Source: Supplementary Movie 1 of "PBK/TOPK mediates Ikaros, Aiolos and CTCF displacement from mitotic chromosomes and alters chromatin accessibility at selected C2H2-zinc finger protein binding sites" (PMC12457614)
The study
The authors ask which DNA-binding proteins stay on chromosomes and which leave when cells divide, and which kinases control this. A main subject is Ikaros, a C2H2-zinc finger transcription factor of lymphoid cells. They tagged it at its own gene, Ikzf1, with the green fluorescent protein mNeonGreen, in cultured Abelson-transformed mouse preB cells.

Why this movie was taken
To follow tagged Ikaros in living, unfixed cells, since fixation can itself strip proteins from mitotic chromosomes. This is knock-in clone 1.1, heterozygous (one tagged allele; the other carries a frameshift mutation); no inhibitor treatment is mentioned. Left panel: DNA, stained with SiR-DNA. Middle panel: Ikaros-mNeonGreen. Right panel: merge, DNA magenta and Ikaros green. Spinning-disk microscope, 60x objective, one z-stack (3 µm steps) every 3 min; whether a single plane or a projection is shown is not stated. 29 frames, no printed clock. Scale bar 5 µm.

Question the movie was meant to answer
Where is Ikaros relative to the DNA as a living cell passes through mitosis, and does this change over time?

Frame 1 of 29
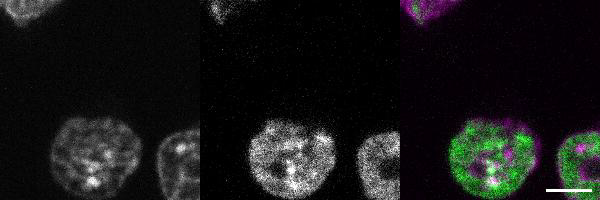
These are Abelson-transformed mouse preB cells, which v-Abl kinase signalling keeps dividing. Ikaros binds DNA through C2H2 zinc fingers and regulates lymphoid genes, restraining proliferation and promoting differentiation; in other work on cycling lymphoid cells it also gathers at pericentromeric heterochromatin. At mitosis chromosomes condense, transcription largely stops and the nuclear envelope opens, so a protein that loses its grip on DNA can disperse into the cytoplasm. Earlier studies linked mitotic phosphorylation of zinc-finger linkers, including those of Ikaros, to reduced DNA binding (PMC4359306). This movie can show whether Ikaros leaves and returns, but not which kinase is responsible. Since mNeonGreen sits on the only intact Ikzf1 allele, nearly all working Ikaros should carry the tag, although loss of the other allele may lower its total amount.

For now the central cell keeps Ikaros inside a rounded nucleus about 10 µm across, with almost none detectable outside, which implies an intact nuclear envelope. Ikaros is patchy: it overlaps some bright DNA foci, probably chromocenters of clustered pericentromeric heterochromatin, but is sparse at others and along parts of the DNA edge. The neighbour is in interphase, with a large gap low in both DNA and Ikaros, probably a nucleolus. The central cell's DNA looks clumpier, without discrete chromosomes, so it could be in G2 or early prophase; one frame cannot decide.

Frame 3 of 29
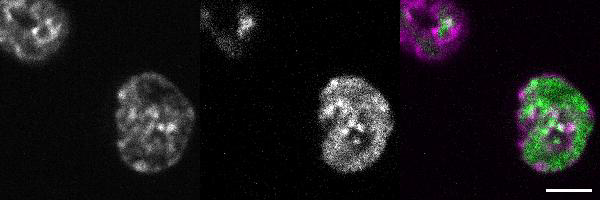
The central cell is still keeping Ikaros within its nucleus after about 6 minutes, so neither envelope breakdown nor release into the cytoplasm has begun. What changes is nuclear shape: the nucleus becomes kidney-shaped, then oval with a shallower notch. Cytoskeletal force or pressure from the cytoplasm probably bends it; lymphoid nuclei often indent beside the centrosome, but none is labelled here.

Inside, Ikaros forms several foci around a dark, nucleolus-like region, some overlapping bright DNA. Changes in individual foci may reflect nuclear rotation or a different focal plane rather than rebinding. A persisting nucleolus would argue against late prophase, and no discrete chromosomes are resolved, so G2 or early prophase remains possible. Some of the DNA-rich, Ikaros-poor edge could be peripheral heterochromatin, though movement between channel exposures could exaggerate it.

The upper neighbour shows dimmer Ikaros concentrated in one patch beside DNA-rich foci, suggesting that abundance or distribution varies between cells, unless focus differs.

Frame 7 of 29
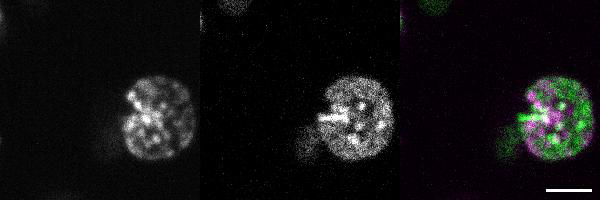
The central cell still holds Ikaros inside its nucleus at about 18 minutes, so I see no envelope breakdown or dispersal. Its nucleus bends, becomes deeply lobed, then rounds up around a remaining notch, more like a pliable interphase nucleus than chromosome condensation. Ikaros falls to about half or less at one time point and recovers by the next, while the DNA stays just as sharp and dims only by about a fifth. The nucleus therefore did not simply leave the focal plane; the optical section probably grazed its periphery, where DNA is Ikaros-poor, or it moved between the two exposures. So brief a dip is not a release.

Ikaros now forms several compact foci, some coinciding with bright DNA spots, while DNA beside the notch stays Ikaros-poor. This fits binding at only some chromocenters. The intense bar at the notch could be heterochromatin along a fold, but it slightly overshoots the DNA, perhaps through movement between exposures. The faint haze outside is a local patch, more likely an out-of-focus neighbour than leakage.

The upper neighbour briefly showed Ikaros throughout its interior and a DNA-rich, Ikaros-poor rim. This supports Ikaros exclusion from peripheral heterochromatin and corrects my earlier "one patch" impression, which probably reflected focus.

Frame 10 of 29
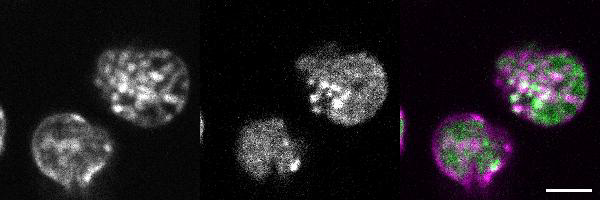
The central cell is probably entering prophase. By about 24 to 27 minutes its DNA has resolved from a few bright spots on a smoother background into many dense clumps separated by darker gaps, as expected when condensin starts compacting chromosomes. The interphase-like neighbour that has moved in keeps smooth DNA at the same moment, so a general imaging change is unlikely; a different focal plane through the central nucleus remains possible. The lobed, pliable nucleus of the previous interval was then probably in G2.

Ikaros is still held in the nucleus, so the envelope is probably still a barrier. Compact foci persist on one side, many on dense DNA, and the densest clumps carry roughly 1.5 times the nuclear average, at least as much as before. Early condensation alone therefore has not stripped Ikaros from these sites. An even haze fills the DNA-sparse side; it could be a pool beginning to loosen from chromatin, but compaction alone could also crowd out an unchanged pool. The neighbour again shows an Ikaros-poor DNA rim, plus one intense focus beside its nuclear cleft.

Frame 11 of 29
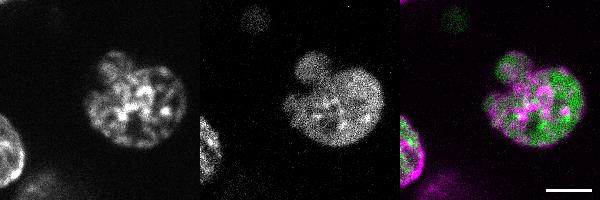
The central cell looks further into prophase at about 30 minutes, with Ikaros apparently shifting from concentrated sites into the nucleoplasm before the envelope opens. Its DNA now forms coarser clumps and short thread-like stretches. The cluster of intense Ikaros foci has shrunk to a few weaker spots, while an even haze fills the nucleus, strongest on the side where DNA is sparse. Several of the densest DNA clumps are now Ikaros-poor, which favours loosening from chromatin over simple crowding, since crowding alone would not dim the foci. Another focal plane could still have hidden them.

Ikaros ends sharply at the nuclear edge, so the envelope probably still confines it. It also fills a rounded lobe bulging from the nucleus, with DNA mostly around the lobe's rim. Cytoskeletal pulling on a softening envelope could produce this, but the nucleus was already lobed earlier.

A different neighbour keeps patchy Ikaros inside an Ikaros-poor DNA rim, an interphase-like pattern.

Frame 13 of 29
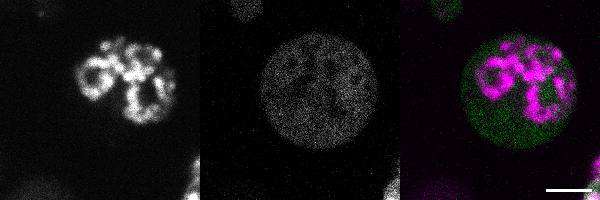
The central cell has broken down its nuclear envelope and entered prometaphase, and Ikaros has spilled into the whole cell. At about 33 minutes the envelope still held Ikaros, but its compact foci were gone and it lay mainly between the DNA clumps, with even the densest clumps appearing as dark holes. Three minutes later Ikaros fills a round cell about 12 to 13 µm across. Loosening therefore seems to have come first, so opening of the envelope did not cause it, which strengthens the earlier reading.

Condensation has meanwhile gathered the chromosomes into thick, looping masses, and these remain darker than the surrounding cytoplasm in the Ikaros signal. Most Ikaros is thus off the chromosomes, though weak or brief binding could persist. Its sharp dimming probably reflects dilution into a larger volume, although degradation is not excluded. Mitotic phosphorylation of the zinc-finger linkers would fit, but this movie does not test it.

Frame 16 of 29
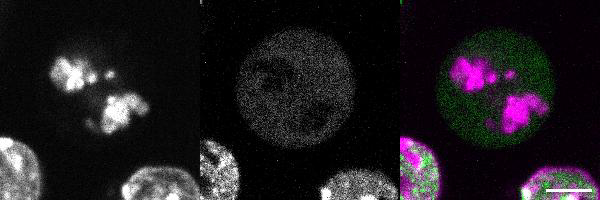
The central cell is still in prometaphase at about 45 minutes, with its spindle probably gathering the chromosomes and Ikaros still off them. Over nine minutes the open chromosome loops pack into two dense clumps, with small pieces between them that are probably chromosomes or arms crossing the focal plane. I doubt this is anaphase: the clumps are irregular, no metaphase plate came first, and the cell stays round, about 13 µm across, without elongation or a furrow. One optical slice through a ring of chromosomes around the spindle could give two clumps, although spindle poles are unlabelled.

Ikaros remains spread through the cell, and its two darkest areas match the chromosome clumps, so exclusion persists as the chromosomes compact. Its cytoplasmic level stays roughly steady, favouring dilution over rapid ongoing degradation as the cause of the earlier dimming. Neighbouring interphase nuclei keep bright, patchy Ikaros, including foci on dense DNA, so the release is specific to the mitotic cell rather than bleaching.

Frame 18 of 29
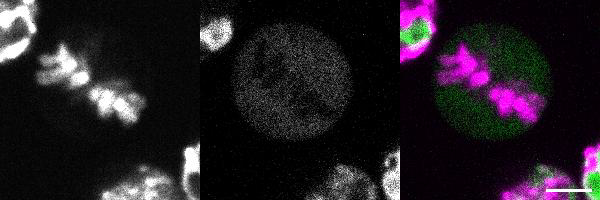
The central cell is now probably bringing its chromosomes onto a metaphase plate, at about 51 minutes. Its two clumps have converged into one band across almost the whole cell, the small pieces once lying between them are no longer separate, and arms splay outward at one end. Kinetochore microtubules probably drive this alignment, though the spindle is unlabelled. Convergence further weakens the anaphase alternative. The narrow gap left in the middle fits a ring of chromosomes seen edge-on, with spindle fibres passing through its centre, but incomplete alignment could look the same.

Ikaros stays dispersed through the cell at a similar level, and its dark zones rearrange from two patches into a band matching the plate. Exclusion therefore follows the chromosomes, and I see no rebinding.

One newly arrived neighbour has very bright, clumped DNA around a DNA-poor interior filled with Ikaros; it may be dying, so I would not use it as a normal interphase comparison.

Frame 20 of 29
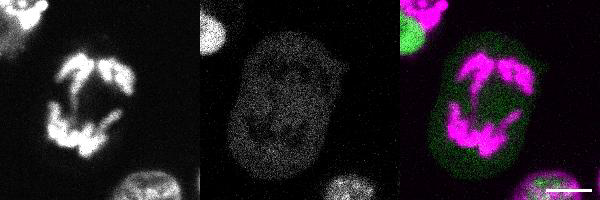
The central cell has entered anaphase. At about 54 minutes its chromosomes still formed a plate, and by 57 minutes two sets have centres roughly 7 µm apart, which confirms the metaphase reading. The anaphase-promoting complex has probably triggered destruction of securin, freeing separase to cut cohesin, so spindle microtubules can pull the sisters apart. Arms trail toward the middle in V shapes, as expected when kinetochores lead. One thin DNA strand nearly spans the gap and could be a long trailing arm or a chromatin bridge. The cell has stretched from about 13 to 17 µm, probably through spindle elongation and cortical remodelling, without a clear cleavage furrow yet.

Ikaros remains dispersed at a similar level, filling the space between the sets, while both sets appear as darker zones. Sister separation therefore does not bring immediate rebinding. Cdk1 activity normally falls around now, so chromosome binding may also need further dephosphorylation or decondensation, which this movie cannot distinguish.

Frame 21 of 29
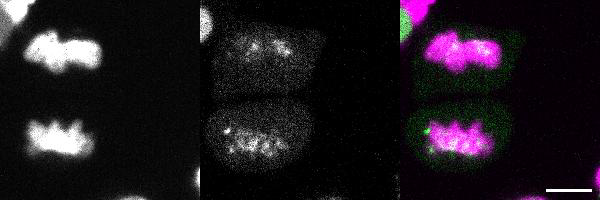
Ikaros is returning to the chromosomes in both daughters as the central cell reaches late anaphase or telophase, at about 60 minutes. In place of dark zones, each DNA mass now carries several Ikaros foci, and the chromosomes overall hold about three times the cytoplasmic level. The cytoplasm has meanwhile lost roughly a third of its Ikaros, as expected if existing protein moved onto DNA. Since the DNA is still tightly packed, binding does not need bulk decondensation, which narrows my earlier alternatives. Falling Cdk1 activity and phosphatases probably restore DNA binding, but neither is measured; in other cells zinc-finger linkers lose their mitotic phosphates gradually during telophase (PMC4359306). Foci rather than even coating suggest preferred sites. In both daughters nearly all the brightest Ikaros lies in the polar half of the DNA, closer to the edge in the lower one, and the pericentromeres of mouse chromosomes should lead there. One intense spot at the DNA edge could be a bound site displaced between exposures or a small aggregate.

Cytokinesis has also advanced: an Ikaros-poor line separates the daughters, probably ingressed membrane, though a thin connection may persist. The thin DNA strand is gone from view, favouring a trailing arm over a lasting bridge.

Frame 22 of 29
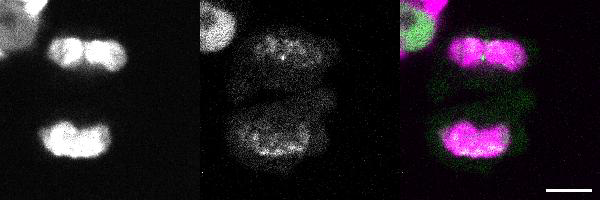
Both daughters are now in telophase at about 63 minutes, and Ikaros stays on the pole-facing side of their chromosomes. In the lower daughter its foci line up along the polar edge of the DNA. In the upper daughter most of the brightest Ikaros is still in the polar half, and more of it now reaches the outer third. Pericentromeres should lead there, so Ikaros is probably rebinding heterochromatin first, although no centromere marker confirms it.

The trailing arms have drawn in and each DNA mass has a smoother outline, probably as chromosomes cluster while the envelope re-forms. The masses have not visibly shrunk, and the lower one covers slightly more area, so this looks like gathering rather than further compaction. Cytoplasmic Ikaros holds at the reduced level reached three minutes ago, so strong nuclear import is not yet evident. One intense spot sits in a cleft between two DNA lobes of the upper daughter, off the densest DNA, so a small aggregate remains possible.

The daughters' borders have become irregular, perhaps from cortical blebbing, with a dark cleft still between them.

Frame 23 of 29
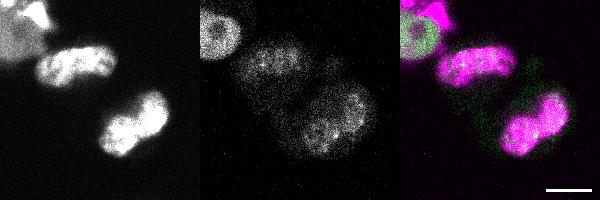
Both daughters are in late telophase by about 66 minutes, probably starting to rebuild interphase-like nuclei while most Ikaros stays with their DNA. It forms a patchy signal with scattered foci, and the surrounding cytoplasm is slightly dimmer than before. A resealing envelope and resumed import could begin this way, although weak cytoplasmic Ikaros remains and a different focal plane could change the contrast. The lower daughter still keeps most of its brightest Ikaros toward the pole, if less clearly as a line, while the foci in the upper daughter run more through the middle. Binding at further sites or chromosome rearrangement would fit the upper one.

The upper DNA mass shows darker gaps, perhaps early decondensation. The lower looks dense, but its DNA signal is near the display limit, which could hide similar gaps. The intense spot in the upper cleft is no longer evident, which makes a stable aggregate less likely, unless it left the focal plane.

The daughters' shared axis has swung by roughly 45° while their DNA masses stay about 9 µm apart, so they probably turned as a pair, still joined by a midbody.

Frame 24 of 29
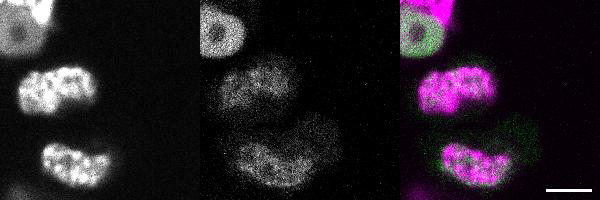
The daughters are probably leaving telophase at about 69 minutes, loosening their chromatin while Ikaros spreads through the new nuclei. The lower daughter's DNA, which looked almost uniformly dense three minutes ago, now shows bright clumps separated by darker gaps, and the upper one has more gaps too. Having both change favours decondensation, although the lower DNA was near the display limit before and a focal shift could add to the change.

Ikaros now fills each DNA-containing region more evenly, and its polar bias has largely gone in both daughters. The discrete foci have mostly faded into a grainy signal. Ikaros could be spreading over newly accessible sites, or an imported soluble pool could be masking the foci; location alone cannot separate these. Import is at best incomplete, because a weak haze, hardly dimmer than before, still fills the lower daughter's cytoplasm beside its nucleus. The brighter neighbour is the cell with abnormally clumped DNA that may be dying, so its Ikaros level is not a fair measure of full recovery.

The sister pair has swung back by about 30°, with a dark gap still between the daughters.

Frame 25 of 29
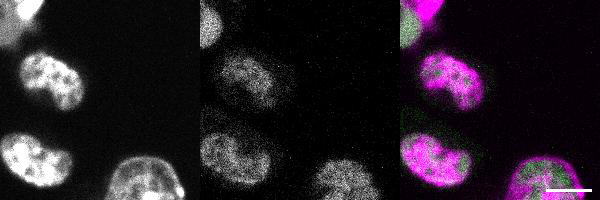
The daughters are rebuilding interphase nuclei at about 72 minutes, opening their chromatin while holding Ikaros inside. The lower nucleus covers more area and has a smoother outline than three minutes ago, consistent with import-driven swelling, but the upper one covers less, so both may simply be cut at other levels. In both daughters, rounded DNA-poor gaps now separate dense clumps, probably decondensed chromatin or re-forming nucleoli, which supports the earlier decondensation reading.

Ikaros lies over both kinds of region: it occupies some gaps, including the DNA-sparse end of the lower nucleus, and also covers dense clumps, with no consistent preference. This is unlike prophase, when the densest DNA stood out as Ikaros-poor holes. A soluble pool mixed with widespread binding would explain it. The upper daughter hints at an Ikaros-poor DNA rim like that of the interphase neighbour entering view, but the lower keeps Ikaros along one edge, so the pattern is not yet uniform. Average nuclear Ikaros is already comparable to that neighbour's, although its nucleus is only partly in view.

Weak Ikaros persists in the lower daughter's cytoplasm, facing its sister, so import is still incomplete.

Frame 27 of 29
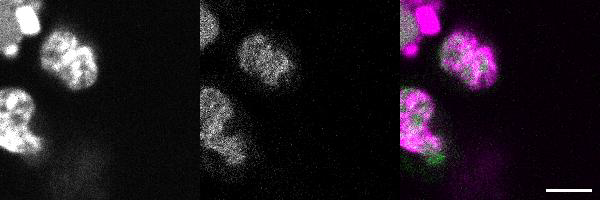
The daughters are in early G1-like nuclear rebuilding at about 78 minutes, with chromatin loosening and Ikaros held mainly inside. The upper nucleus has become rounder, about half a micrometre wider but shorter, with nearly the same area in section, so swelling is not yet clear in this interval. Grey, loosely packed DNA now fills much of its two lobes. Dense chromatin still lines the cleft between them, perhaps heterochromatin at a fold. Decondensation probably drives the change in texture, although rotation or a new focal level could add to it.

Ikaros fills this nucleus as a grainy signal without strong foci, while only a faint haze surrounds it, so the interphase pattern has not fully returned. In the lower daughter, Ikaros occupies at least one DNA-poor gap, making that gap less likely to be a nucleolus, as I suggested earlier. Ikaros overshooting its lower lobe probably reflects movement between exposures, though residual cytoplasmic protein is possible.

The neighbour's DNA has rounded into intensely bright, separate bodies, strengthening the suspicion of a dying cell.

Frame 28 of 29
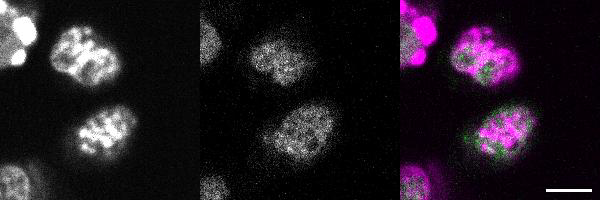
The daughters, at about 81 minutes, are still sorting their chromatin into dense and open regions, while Ikaros occupies both. In the upper nucleus each lobe now has a clear DNA-poor interior that contains Ikaros, while the DNA along much of the outer edge is Ikaros-poor. Across the nuclear interior, however, Ikaros is nearly as strong over dense DNA as over sparse DNA, so I see no firm preference. The poor edge moves toward the interphase neighbours' Ikaros-poor rim, but without their intense foci. Ikaros in these gaps argues that they are not simply nucleoli, though it does not show whether the protein is bound or soluble.

The lower nucleus has probably swung around its sister by about 55°, with their centres still roughly 9 µm apart, as expected if a midbody still tethers them. A different cell moving into focus remains possible. If it is the sister, it keeps coarser DNA clumps, with Ikaros over and around them and out to the edge, so the two may be reopening unevenly unless the focal level differs. Only a weak cytoplasmic haze remains.

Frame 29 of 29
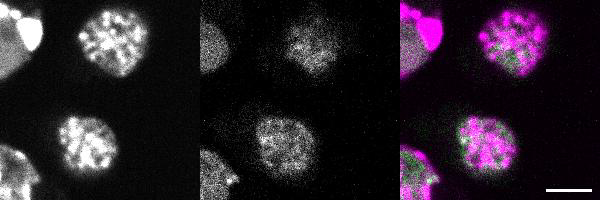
The daughters are in early G1-like recovery at about 84 minutes, with Ikaros back in both nuclei but its interphase pattern still incomplete. The upper nucleus has lost its deep cleft and is now round, about 7.5 µm across, with many compact DNA spots separated by dimmer chromatin. These could be re-forming chromocenters, though rotation or a new focal level could also expose them. Ikaros neither marks nor clearly avoids these spots. It is stronger in one half of this nucleus, including a DNA-sparse part, while the lower nucleus holds it more evenly, with a few weak spots near its edge and an average level close to that of the mother nucleus before mitosis. A faint cytoplasmic haze remains.

Both nuclei cover more area than three minutes ago, as swelling would produce, and their centres have moved from roughly 9 to 12 µm apart, perhaps because the midbody has stretched or been cut; neither is visible.

Overall, Ikaros loosened in prophase, stayed off chromosomes through early anaphase, and returned within about three minutes, before obvious decondensation. The early polar foci have not matured into the intense interphase foci, so first rebinding and full reorganization appear to be separate steps.

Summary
Ikaros binds DNA through zinc fingers, and in this one preB cell its chromosome association fell and returned with division. From 0 to 27 minutes the nucleus held Ikaros patchily, with foci on some DNA-dense sites that outlasted the first condensation. At about 30 to 33 minutes the foci faded and Ikaros moved between the DNA clumps, still confined by the nuclear envelope. By 36 minutes the envelope had opened and Ikaros filled the cell. Its level fell about 2.6-fold, close to what spreading from nucleus to whole cell predicts, and then stayed steady through chromosome gathering, alignment (51 to 54 minutes) and sister separation (57 minutes), favouring dilution over degradation. At 60 minutes Ikaros foci reappeared on the still-compact daughter chromosomes while the cytoplasm lost about a third of its Ikaros. From 66 to 84 minutes the chromatin opened and Ikaros was held in the nuclei, probably with resumed import, without regaining intense foci. Zinc-finger phosphorylation, reversed as Cdk1 activity falls and phosphatases act, could explain this cycle, but neither was measured.

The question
The movie clearly answers where most Ikaros is, and shows that this changes. Ikaros is nuclear and partly focal before division (frames 1 to 10), loses its foci in prophase (frames 11 to 12), and is dispersed and depleted over chromosomes from prometaphase to anaphase (frames 13 to 20). It returns to the chromosomes by frame 21, within one three-minute interval, and is mainly nuclear by frames 24 to 29. The answer is partial for binding itself: weak or brief contacts could hide within the dark zones, and focus shifts blur the exact onset of release. The companion movies of three other clones show the same order, so the sequence is not peculiar to this cell, but four movies say little about variability and none identifies the kinase.

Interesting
First, Ikaros leaves its foci before the envelope opens, so a mitotic kinase may already act inside the nucleus. I am fairly sure, since the three other clones also show Ikaros depleted from dense DNA while still nuclear. In other cells zinc-finger linkers become phosphorylated in the nucleus in mid to late prophase (PMC4359306), which would fit. Photobleaching recovery or single-molecule tracking with an envelope marker, with and without acute kinase inhibition, would test this.

Second, the first returning foci lie mostly toward the spindle poles in both daughters (60 to 63 minutes), and this bias is largely gone by 69 minutes, suggesting that pericentromeric heterochromatin is rebound first. I am fairly sure of the position, which one companion clone shows even more strongly, and less sure of the heterochromatin. Labelling centromeres or major satellite DNA and imaging faster in full volume would test it.

Third, by 84 minutes Ikaros shows no consistent preference for dense or sparse DNA, although one daughter nucleus already holds it at close to the mother's level. Rebuilding interphase foci may therefore need more than importing enough protein, perhaps a later G1 step such as partner recruitment. My confidence is low to moderate, because focus and movement between exposures could blur the pattern. Following many daughters longer, with a heterochromatin marker and mobility measurements, would help.

